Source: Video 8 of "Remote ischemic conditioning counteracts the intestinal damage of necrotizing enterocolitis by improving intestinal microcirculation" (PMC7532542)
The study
The authors induce necrotizing enterocolitis (NEC) in newborn mouse pups from postnatal day 5 (P5) to P9 with hyperosmolar formula by gavage, hypoxia and oral lipopolysaccharide. They test remote ischemic conditioning (RIC): four cycles of 5 min tourniquet occlusion and 5 min reperfusion of the left hind limb, given on two days 48 h apart.

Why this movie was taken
It is one of four live recordings of the ileal submucosa at P9 (breastfed control, NEC, NEC + Stage 1 RIC, NEC + Stage 2 RIC). This one is a RosaGFP NEC pup given Stage 2 RIC, which starts at P6. The anaesthetised, immobilised pup was imaged in vivo by two-photon laser scanning microscopy (910 nm excitation, 20x water immersion). Single panel; green is taken to be GFP, but the paper does not say which cells carry it. The recording is said to depict submucosal arterioles; no vessel is labelled in the frames. 30 frames, interval not stated. Scale bar 50 µm.

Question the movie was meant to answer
In a NEC pup given Stage 2 RIC, how wide are the submucosal arterioles and how does blood move through them?

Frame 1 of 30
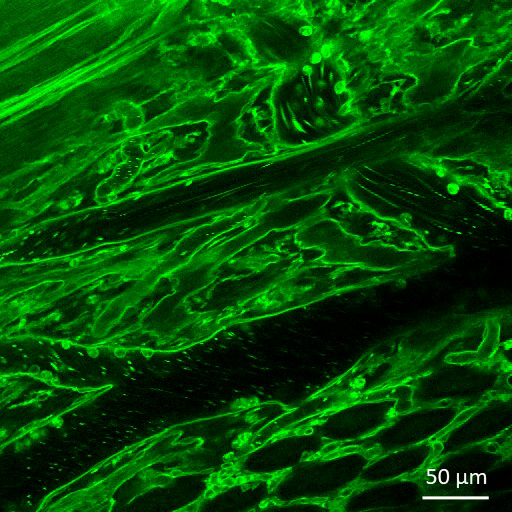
This is the ileal submucosa, where arterioles bring blood from the mesentery, capillaries spread it to muscle and mucosa, and venules drain it. Smooth muscle around the arterioles sets their calibre, and therefore how much oxygen reaches the villi. NEC is thought to narrow these vessels and starve the mucosa. RIC in a distant limb may counter this, and the recording asks whether vessels in a Stage 2 pup are open and carrying blood.

GFP outlines many cells, probably including endothelium, so the vessels appear as dark lumens between thin walls. Two long channels are wide open: the lower is roughly 50–60 µm across and branches, the upper about half that. Their lumens contain short dashes, probably platelets or other small labelled elements smeared as the laser scans, which suggests moving blood; most red cells are probably unlabelled. One frame cannot give direction or speed.

Round cells about 8 µm across, probably leukocytes, sit against the lower channel's wall. In other tissues leukocytes adhere mainly in venules, so this channel may be a venule. Parallel fibres at one edge are probably gut smooth muscle, and the mesh around dark ovals may be capillaries and stroma around crypt bases. Dilation by RIC cannot be judged without the NEC and control recordings.

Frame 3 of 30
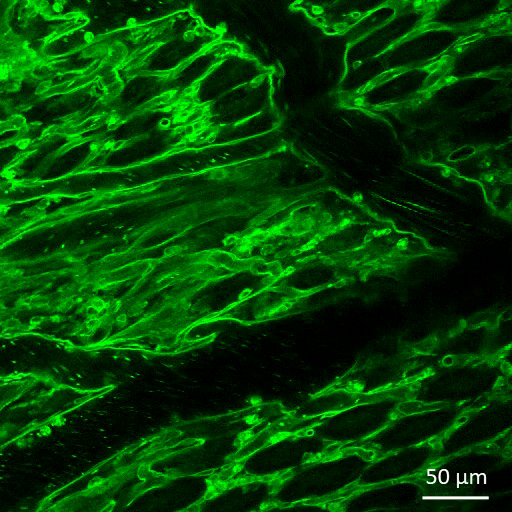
The gut wall has probably shifted or tilted under the objective, through peristalsis, breathing or refocusing, so the optical section now cuts deeper on the side where muscle fibres lay. The fibres are replaced by the mesh around dark ovals, consistent with crypt bases. The upper channel's fading is therefore loss from the plane, not vasoconstriction.

The deeper view clarifies the plumbing. A wide vessel, first seen interrupted by the upper channel, now runs continuously toward the lower channel, so the upper channel probably crosses over it. A small vessel roughly 15 µm across appears to open into this trunk, perhaps a venule draining the mucosa. This branching and the wall-bound round cells favour the wide system being venous; the straighter upper channel is the better arteriole candidate, though unproven.

The lower channel keeps its calibre, and round cells near its branch point stay put, consistent with adherent leukocytes. Dashes recur at new positions within the lumens, supporting ongoing flow, but direction and speed remain unresolved.

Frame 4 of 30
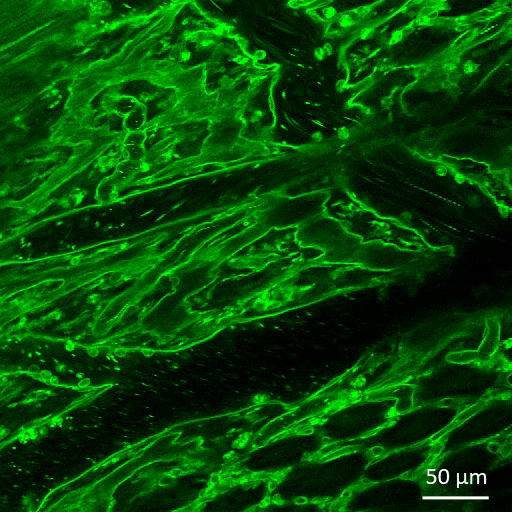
The gut wall has moved back toward the muscle side, probably through peristalsis or refocusing, and the upper vessel is again open at roughly 30 µm. Its return at the earlier width supports the view that it left the plane rather than constricting. It covers the wide trunk where the two meet, and the small tributary is hidden, consistent with the vessel crossing over them.

A coiled vessel about 16 µm wide, lost in the deeper plane, again reaches this vessel's wall as it did at the start. Bright dashes in its lumen suggest that it carries blood. It may be a side branch, but no opening is visible. Its scalloped outline could reflect ringed smooth muscle or slack tissue, so it is not evidence of spasm.

More round cells line the lower channel, especially at its fork, while the upper vessel has few. That contrast strengthens the venule and arteriole assignments, although the new plane alone could have revealed these cells. Axis-aligned dashes in the upper vessel suggest flow, without giving its speed or direction.

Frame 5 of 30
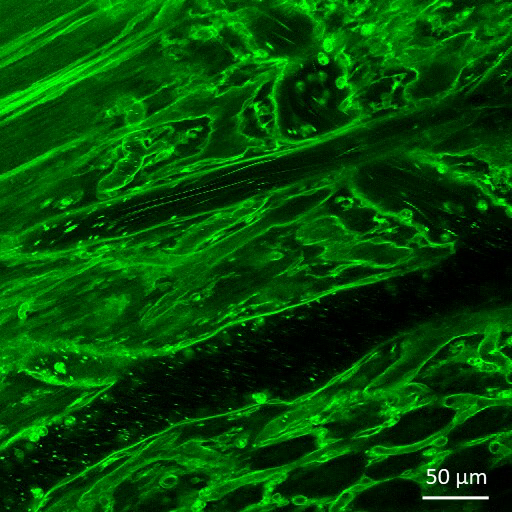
Blood is moving along the upper vessel, the arteriole candidate, and seems to have quickened. Its short, steep dashes have become long dotted tracks parallel to its axis, as expected when successive scan lines catch the same moving particle. Each particle now shifts about four times as far along from one scan line to the next, which a faster stream would do. If the scan runs downward, the tracks' slant means flow toward the vessel's tapering end. By the same logic, the dotted tracks seen earlier in the wide trunk suggest drainage into the lower channel, a venous pattern. Without scan timing, both directions are inferences and absolute speed cannot be calculated.

The gut wall has shifted again. Muscle fibres return and hide the loop's far end, so the upper vessel's taper is probably exit from the plane. Its open stretch still measures about 30 µm, giving no sign of constriction. The coiled vessel's rounded end shows no opening into the upper vessel.

Round cells hold position on the trunk and lower-channel walls, consistent with firm adhesion.

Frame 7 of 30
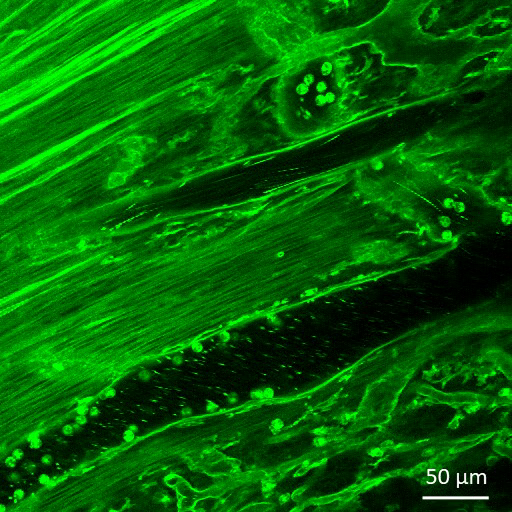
The wide, probably venous vessels are holding leukocytes on their walls while blood streams past. About six round cells in the trunk were blurred in the last two frames; they are now sharp and in nearly the same arrangement, as a fast track crosses the trunk downstream. The gut wall has shifted again and the section grazes the trunk's muscle-facing roof, so these cells are probably stuck there. The many extra cells on the lower channel's walls are likely revealed the same way, not newly recruited. Adhesion fits NEC inflammation, but one untreated field would be needed to judge it.

The upper vessel stays open at about 30 µm with few round cells, and lies nearer the muscle, supporting the crossover. Its dotted tracks shrank to short, steep dashes and then returned long and parallel, so its blood probably slowed and sped up again.

The lower channel's short dashes cross its axis. If the scan runs downward, the two vessels carry blood in opposite directions, as paired arteriole and venule would. That remains an inference.

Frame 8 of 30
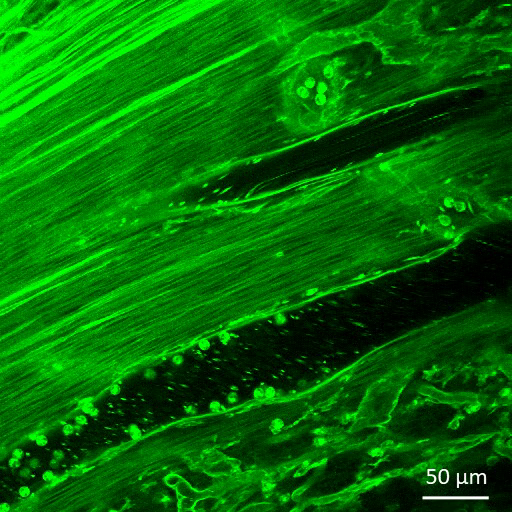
Some leukocytes are inching along the lower channel's wall while others stay stuck. This corrects my claim that all were firmly held. Several have moved about 3-6 µm toward the trunk junction, one closing on a stationary neighbour, while the tissue below stayed nearly still. Slow rolling, driven by flow through brief selectin bonds, is the likely explanation, though crawling is possible without a known interval. In other tissues rolling is typical of venules and goes downstream. If so here, blood runs toward the junction, matching my scan-based guess and strengthening the venule assignment.

The gut wall has shifted toward the muscle again, so fibres cover the upper vessel's flank and the section grazes the trunk's roof. Five round cells still appear there, supporting roof attachment; the sixth may have left or dropped from the plane.

The upper vessel remains close to 30 µm where it is best cut. Its labelled elements form long tracks mid-lumen but short dashes at the taper, probably slower blood near the wall rather than a narrowing.

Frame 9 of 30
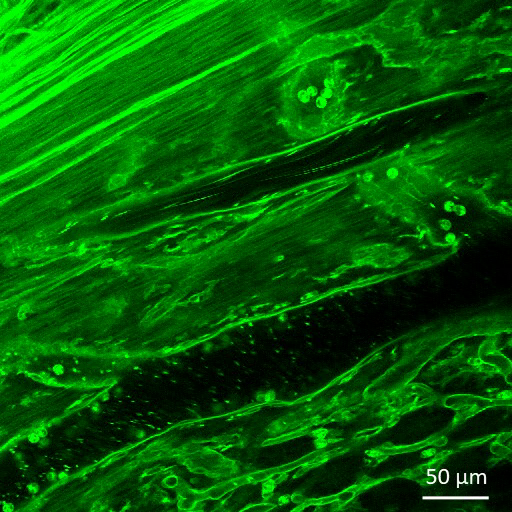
Leukocytes seem to be creeping downstream in the trunk too. The cluster just upstream of the upper vessel has tightened as its trailing cells advanced roughly 5–9 µm toward the lower channel, while the surrounding outline barely moved. Unequal steps argue against tissue drift alone and support slow rolling. The cells nearest the junction keep their spacing, shifting only 3–4 µm with the wall, consistent with firm adhesion.

The section has moved deeper again, away from the muscle. Many cells on the lower channel's muscle-side wall vanish together, probably left above the plane rather than detached. A branch about 20 µm wide opens into this channel; its acute angle points toward the trunk junction, as expected if venules converge there, though a dividing arteriole could look similar.

The upper vessel is open well beyond its former taper, so that taper was exit from the plane. It remains about 25–30 µm wide, with long tracks showing flow. Around the crypts, thin-walled capillaries are clearer, but their perfusion is unproven.

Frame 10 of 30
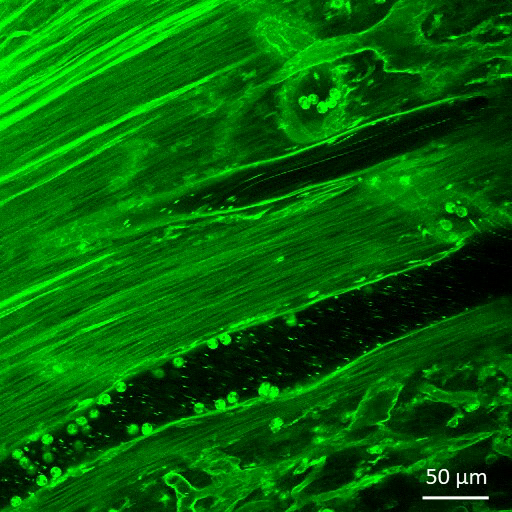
Leukocytes go on creeping through the trunk while blood passes them. In the cluster upstream of the upper vessel, two cells have advanced about 4–6 µm beyond the local wall shift, and their neighbours much less. Two others past the crossover, now blurred, seem to have moved roughly 5–9 µm toward the lower channel. Three cells at the junction have hardly moved, so rolling and firm adhesion coexist, probably reflecting different bond strengths. Dotted tracks aligned with the trunk reach its mouth, supporting flow into the lower channel, though direction still rests on the scan assumption.

The section has returned toward the muscle, and about twenty leukocytes again line the lower channel's end away from the junction. Their repeated return with this plane argues for a standing population on the muscle-facing side, not sudden recruitment. The channel looks narrower there because the section cuts nearer its roof; toward the junction its width is unchanged. The upper vessel stays near 30 µm, with long mid-lumen tracks showing continued flow.

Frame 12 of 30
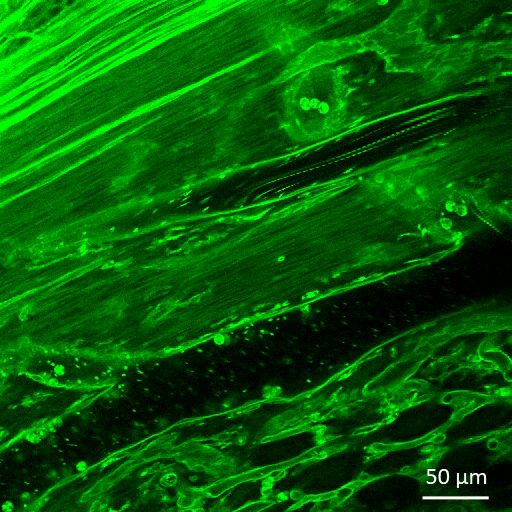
Leukocytes keep rolling along the lower channel's wall toward the trunk junction. While the surrounding muscle barely moved, several advanced about 4-8 µm and neighbours stayed put, so tissue drift cannot explain their steps. Three cells at the trunk mouth have shifted less than about 1 µm, consistent with firm adhesion, as labelled elements streak past them into the channel. Of the cluster upstream of the upper vessel, three cells remain nearly fixed; the other two have rolled on or left the plane.

The section then moved deeper, and most wall-bound leukocytes vanished with the muscle-side roof, so this is not mass detachment. The roughly 20 µm branch reappears, now holding a round cell and compact dots, perhaps slower blood. Its fork opens in the rolling direction, which favours a venous confluence over a dividing arteriole.

The upper vessel stays about 30 µm wide with several parallel tracks, so the arteriole candidate remains open and flowing.

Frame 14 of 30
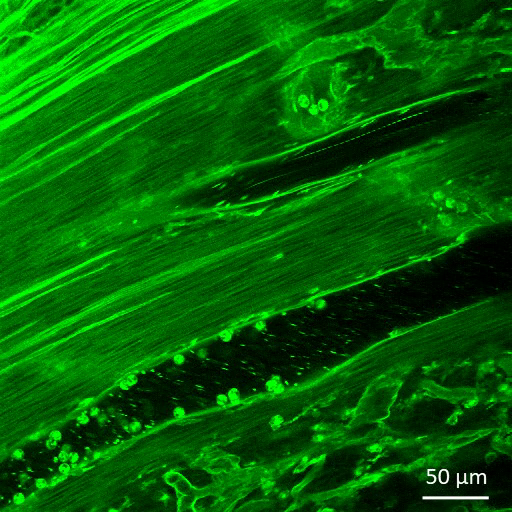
Leukocytes are rolling along both walls of the lower channel toward the trunk junction. Over the last frame several advanced about 3–8 µm while the muscle beside them stayed still and neighbours did not move. Such uneven steps in one direction fit weak selectin bonds forming and breaking under flow, and strengthen the venule assignment. In the trunk, a trailing leukocyte has moved roughly 13 µm over two frames and closed on the three stationary cells at the junction. Further upstream, the middle cell of the fixed trio has just slipped about 5 µm toward the crossover, so my "nearly fixed" was temporary: arrested cells can resume moving.

The section moved back toward the muscle, which hides the side branch and restores the wall-bound leukocytes; this is not recruitment.

The upper vessel remains about 30 µm wide. Its tracks shortened mid-lumen, then one long track returned. The dashes steepened as they shortened and flattened as they lengthened, which points to slower and then faster blood rather than merely different particles, perhaps the heartbeat.

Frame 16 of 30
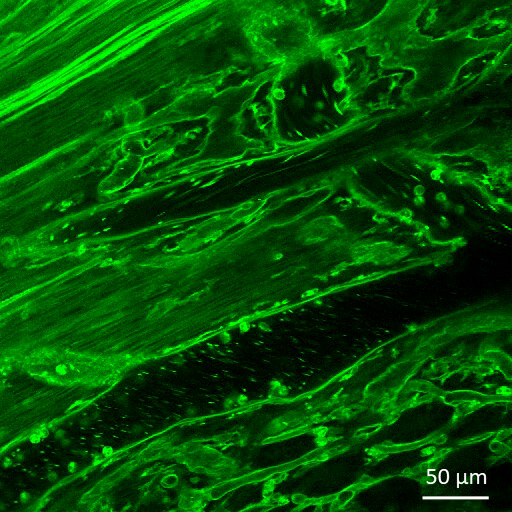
Blood passes through the trunk beneath the upper vessel while leukocytes cling around its wall. The section has dropped deeper, opening the trunk to about 45–50 µm, and dashes lie along its axis on both sides of the crossing, supporting one continuous venous path. The upper vessel veils it between them, as expected from a vessel lying above. Leukocytes now appear on the side walls, while blurred ones over the lumen are probably the roof cells seen before, so adhesion is not confined to the roof.

Before the plane shifted, the middle cell of the upstream trio advanced another 4–5 µm past its neighbours, and several cells on the lower channel rolled about 5 µm. One lower-wall cluster has stayed put throughout, consistent with firm adhesion.

The upper vessel is still about 30 µm wide and now open much farther along. At nearly constant depth its mid-lumen track gave way to short dashes that lie more steeply across the stream, then flattened again. Tilt as well as length has now swung back and forth several times, which favours varying, perhaps pulsatile, flow over chance passage of different particles.

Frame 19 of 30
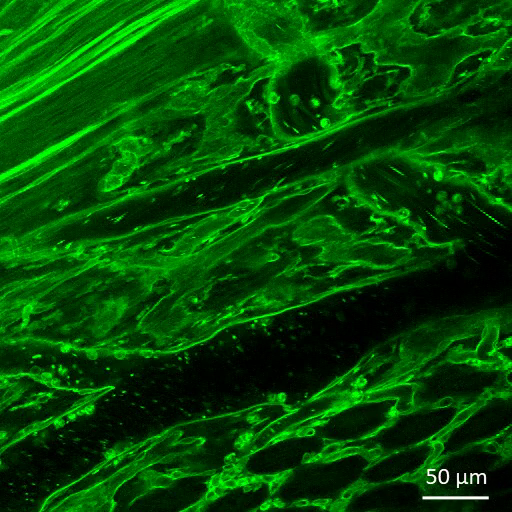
The side branch now shows itself as a leukocyte-lined tributary of the lower channel. The section has dropped deeper, replacing the muscle with an open lumen about 30 µm wide, broader than in shallower cuts. Round cells sit along its outer wall and on both faces of the septum dividing it from the channel. Until this shift one cell on its roof had not moved, so these cells were revealed rather than newly recruited. The septum's tip points the way leukocytes roll, which further favours a venous confluence.

Before the shift, a lower-wall leukocyte rolled about 10 µm over two frames while a cluster opposite stayed put. In the trunk, three roof cells sharpened as tracks streamed past. Two held still, while the one nearest the crossover crept about 3–4 µm per frame toward it. Near the trunk's mouth, trailing cells seem to have closed into a compact group.

Compact dots at the confluence may mean slower blood, though the depth changed too. The arteriole candidate stays about 30 µm wide, and a long track came and went with a matching change of tilt, consistent with slow, fast and slow flow.

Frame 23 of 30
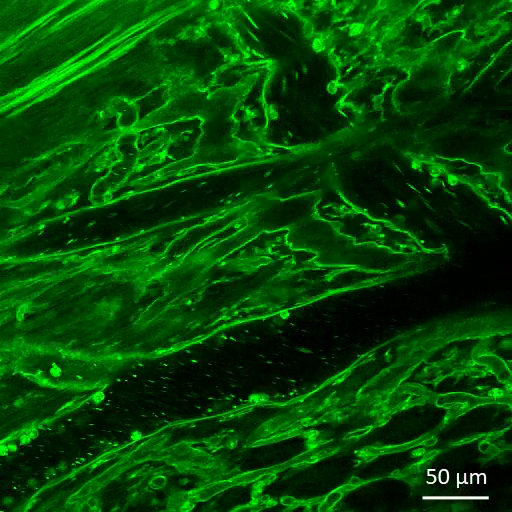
Leukocytes are held, released and rolled along the trunk wall while blood runs past. Of three roof cells upstream of the upper vessel, two stayed in place until the last shift of plane, but the one that had been creeping toward the crossover soon disappeared, probably beneath it. A bright cell then turned up just beyond the crossover and moved about 6 µm toward the lower channel as the wall beside it stayed still. It is unlikely to be the missing cell, which would have needed to cover about 75 µm in two frames, several times any step tracked here; it had more likely entered the crossover earlier. A leukocyte on the lower channel's wall advanced about 5 µm, then 4 µm, toward the junction, again fitting rolling.

The section finally dropped deeper, opening the trunk and revealing side-wall cells; the roof cells were probably left above it.

The upper vessel remains about 30 µm wide where well cut. Its tracks ran long, short, long and short in turn, and at nearly constant depth each particle's shift between scan lines more than doubled as dashes became a dotted track. That strengthens the case for varying, perhaps pulsatile, arteriolar flow without constriction.

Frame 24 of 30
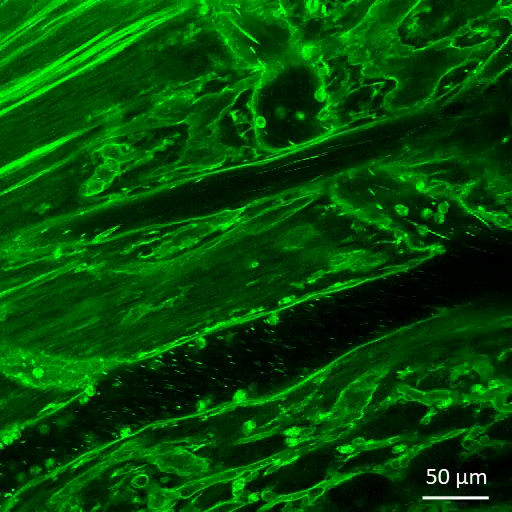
Blood is streaming through the arteriole candidate while leukocytes remain on the venous trunk beneath it. The section has returned toward the muscle, so the upper vessel is open right across the crossover at about 30 µm, with long, parallel dotted tracks in mid-lumen again after a frame of short dashes. Its flank next to the trunk shows two or three parallel lines, which may be endothelium plus smooth muscle or adventitia and would favour an arteriole, although neighbouring fibres could look similar.

In the trunk, two round cells are again visible upstream of the crossing and five form a loose group near its mouth. Their reappearance supports my view that the roof cells had been left above the plane, not washed away. One of the five, at the group's upstream edge, is probably the bright cell last seen just beyond the crossover. Relative to the wall it has gone about 14 µm further, so it kept rolling while the deeper plane hid it. A dotted track passes the group toward the lower channel, so the wall-bound cells are not blocking flow.

Most other identifiable wall cells moved with the tissue. The extra cells along the lower channel were probably revealed by the new depth.

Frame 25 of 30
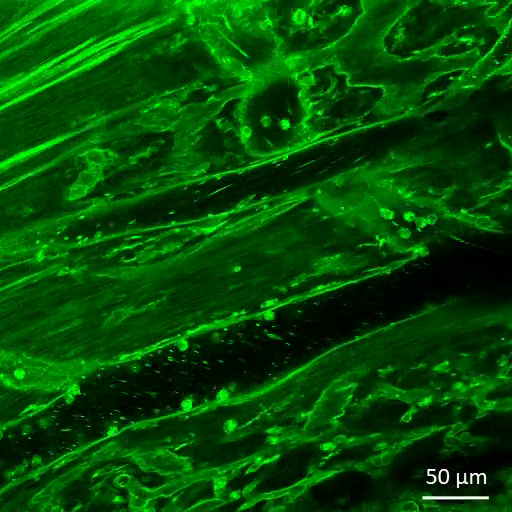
Leukocytes are again moving at two speeds on the vein-like walls: most stay stuck while a few roll with the flow. The gut wall slid about 13 µm sideways, carrying most wall cells with it. One leukocyte on the lower channel's muscle-side wall, however, gained roughly 10 µm toward the trunk junction, while the next cell back kept its place. In the group at the trunk mouth, four cells kept nearly the same arrangement as the fifth slid about 9 µm past its neighbour and took the lead toward the channel. It was neither slowed nor captured by the contact, so a stuck cell need not stop one rolling beside it.

Upstream of the crossover, three cells moved together with the wall. One of them sharpened as the section rose toward the hazy trunk roof, consistent with firm adhesion there.

The arteriole candidate remains about 30 µm wide. Its long dotted tracks have given way to shorter, steeper dashes, so blood is still moving but probably more slowly, as in the earlier alternations; the change of plane makes this step alone weak evidence.

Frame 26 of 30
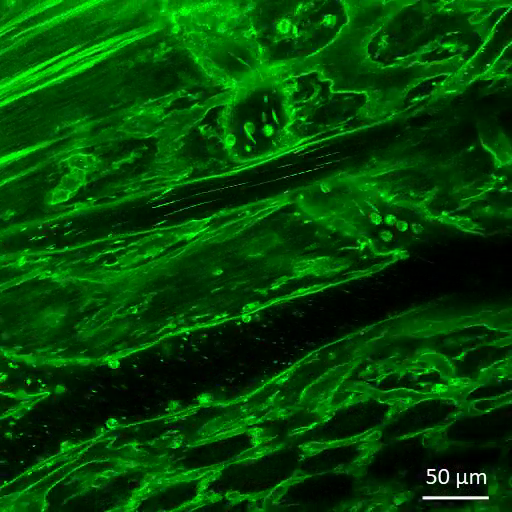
Blood is passing three stuck leukocytes upstream of the crossover. These cells moved with the wall and kept their triangular arrangement, while elongated labelled elements appeared among them, mostly aligned with the trunk. The cells are therefore not plugging the vessel, consistent with firm adhesion.

At the trunk mouth, the trailing leukocyte gained about 6 µm on its stationary neighbours beyond the tissue shift. The leading cell moved a similar distance further toward the channel, so rolling continues at both ends of the loose group. A cell just beyond the crossover sharpened from the faint outline seen before and advanced about 5 µm downstream, so it is rolling too.

In the arteriole candidate, dashes of about 15 µm lengthened into dotted tracks exceeding 60 µm, and each particle's shift between scan lines nearly doubled, again suggesting faster blood, with calibre still near 30 µm. The section has dropped deeper along the lower channel, where the tributary's mouth and septum reappear, so the altered set of wall cells there cannot show recruitment or release.

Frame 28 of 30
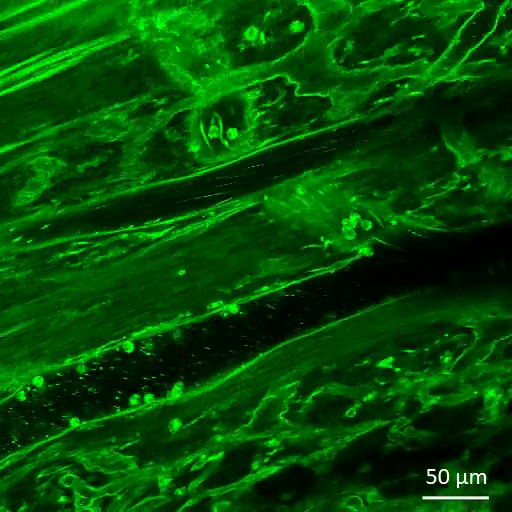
Leukocytes are rolling along both walls of the lower channel. The section moved back toward the muscle, hiding the tributary, then stayed nearly level there. With tissue drift removed, a leukocyte on the muscle-side wall seems to have passed a fixed wall structure by about 13 µm, then gained 3–4 µm more. In that steadier second step, two others advanced about 7 µm while one stayed put.

In the trunk, the cell just beyond the crossover kept rolling about 4–5 µm per frame toward the lower channel. At the mouth, the trailing leukocyte closed about 6 µm onto three stationary cells and then paused. The leading cell vanished; it had been rolling ahead, so it probably went on into the channel, though a change of plane could hide it.

Upstream of the crossover, three adherent leukocytes kept their triangle. A curved track roughly 80 µm long briefly followed the trunk past them, and later streaks bent around two, suggesting that blood flows around stuck cells.

The arteriole candidate stays near 30 µm. Its tracks shortened to small, steep dashes and then lengthened and flattened again, one more swing of what looks like pulsatile flow.

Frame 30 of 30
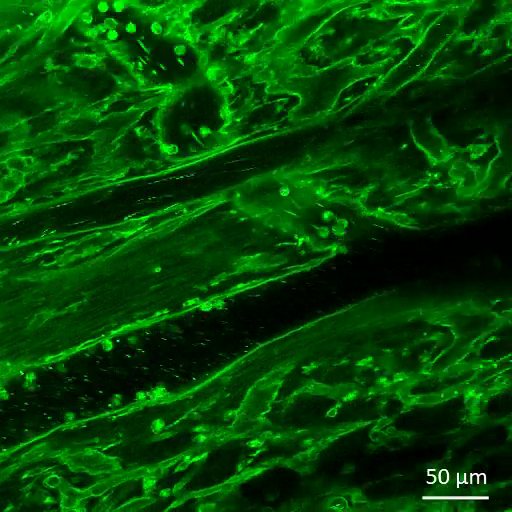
The arteriole candidate ends the movie as it began, open at about 30 µm and carrying blood, while leukocytes still roll and stick in the venous system. Its tracks shortened to steep dashes, then lengthened again, as they have in turn at almost every frame. Chance particles would hardly keep such a rhythm, so pulsatile flow is likely.

At the trunk mouth, the trailing leukocyte slipped about 9 µm, then 8 µm, between three stationary neighbours, so contact had only paused it. Behind it, the cell beyond the crossover rolled on by about 3–5 µm per frame. On the lower channel's far wall, one or two cells closed on a stationary cluster after allowing for tissue drift, while a cell opposite stayed put.

The section then dropped deeper, opening the trunk to about 45–50 µm and revealing some eight round cells farther upstream. A similar group was exposed there three frames earlier, which fits a standing population, and streaks along the trunk show blood passing them.

Perfusion and leukocyte adhesion therefore coexist in this Stage 2 pup. Whether RIC widened the arteriole or changed adhesion needs comparison across groups.

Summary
The ileal submucosa is supplied by arterioles, whose smooth muscle sets how much blood reaches the villi, and drained by venules, where leukocytes usually adhere while arterioles support little adhesion [PMC5438556]. Vessel identities here are inferred. The straight upper vessel, the arteriole candidate, stayed open at about 30 µm from frame 1 to frame 30. Labelled elements, perhaps platelets, streaked along its axis throughout. Their tracks alternated almost every frame between long and flat and short and steep (unbroken from frame 10 to frame 30), as fast and slow blood would; the lower channel shows no such rhythm. This suggests pulsatile flow and supports the arteriole assignment.

Beneath it runs a wide trunk, probably venous, joining a lower channel 50–60 µm across. Round cells, probably leukocytes, lined both. Some stayed stuck while others moved downstream toward and through the junction, usually 3–9 µm per frame and up to about 13 µm, consistent with slow rolling, and blood streamed past them. One apparent roller went from the crossover to the trunk mouth, about 50 µm, over frames 21–30. A leukocyte-lined tributary, clearest in frame 19, appears to join the lower channel.

The gut wall kept shifting through the optical section, so vessels and cells often came and went without constriction, recruitment or detachment. I saw no lasting change in calibre.

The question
The movie answers partly. The arteriole candidate is about 30 µm wide and shows no visible constriction where well cut (frames 1, 7, 14, 24, 30). Its apparent tapers come and go with the section, so they are probably exits from the plane. Blood moves through it in every frame where it is well cut, with long tracks in frames 5, 7, 14 and 24 and short dashes between.

Absolute speed cannot be calculated without scan timing, but the shift of each particle between scan lines roughly doubles from the short-dash to the long-track frames. Direction is inferred: if the scan runs downward, arteriolar blood runs opposite to blood in the lower channel, and trunk and channel converge at their junction. Leukocytes in both venous vessels move that same way, which supports it.

In the companion recordings, arteriole-like vessels measured about 28–31 µm in the control and about 33 µm in the Stage 1 pup. In the NEC pup one was 17–20 µm, but another was about 25–28 µm. With one field per group and unlabelled vessels, a wider arteriole after Stage 2 RIC is plausible but not shown.

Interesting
1. Leukocytes roll and adhere in the venous-looking vessels, while the upper vessel has few. This could mean that venular inflammation persists despite perfusion. It is notable because selectins are often reported as reduced in fetal and premature life [PMC5078115]. I am fairly confident of the stepping, less of cell type or rolling versus crawling. Timed imaging with Ly6G antibody and selectin or integrin blockade, compared across all four groups, would test this.

2. The arteriole candidate's flow alternates between faster and slower frames. A heartbeat sampled near every half cycle would look like this, and the Stage 1 vessel fluctuates too, every three to four frames. Confidence in varying flow is fairly high, in the heartbeat moderate, since breathing or vasomotion could contribute. Fast line scans with plasma dextran and simultaneous ECG would test it.

3. Leukocytes bunch at the trunk mouth, yet rolling cells also slip past the stationary ones there and go on (frames 14, 25 and 28–30). The confluence may therefore slow cells rather than trap them, through low shear or local adhesion molecules. The bunching and passing are moderately certain, the cause speculative. Volumetric tracking with flow mapping and P-selectin or ICAM-1 staining could separate these causes.

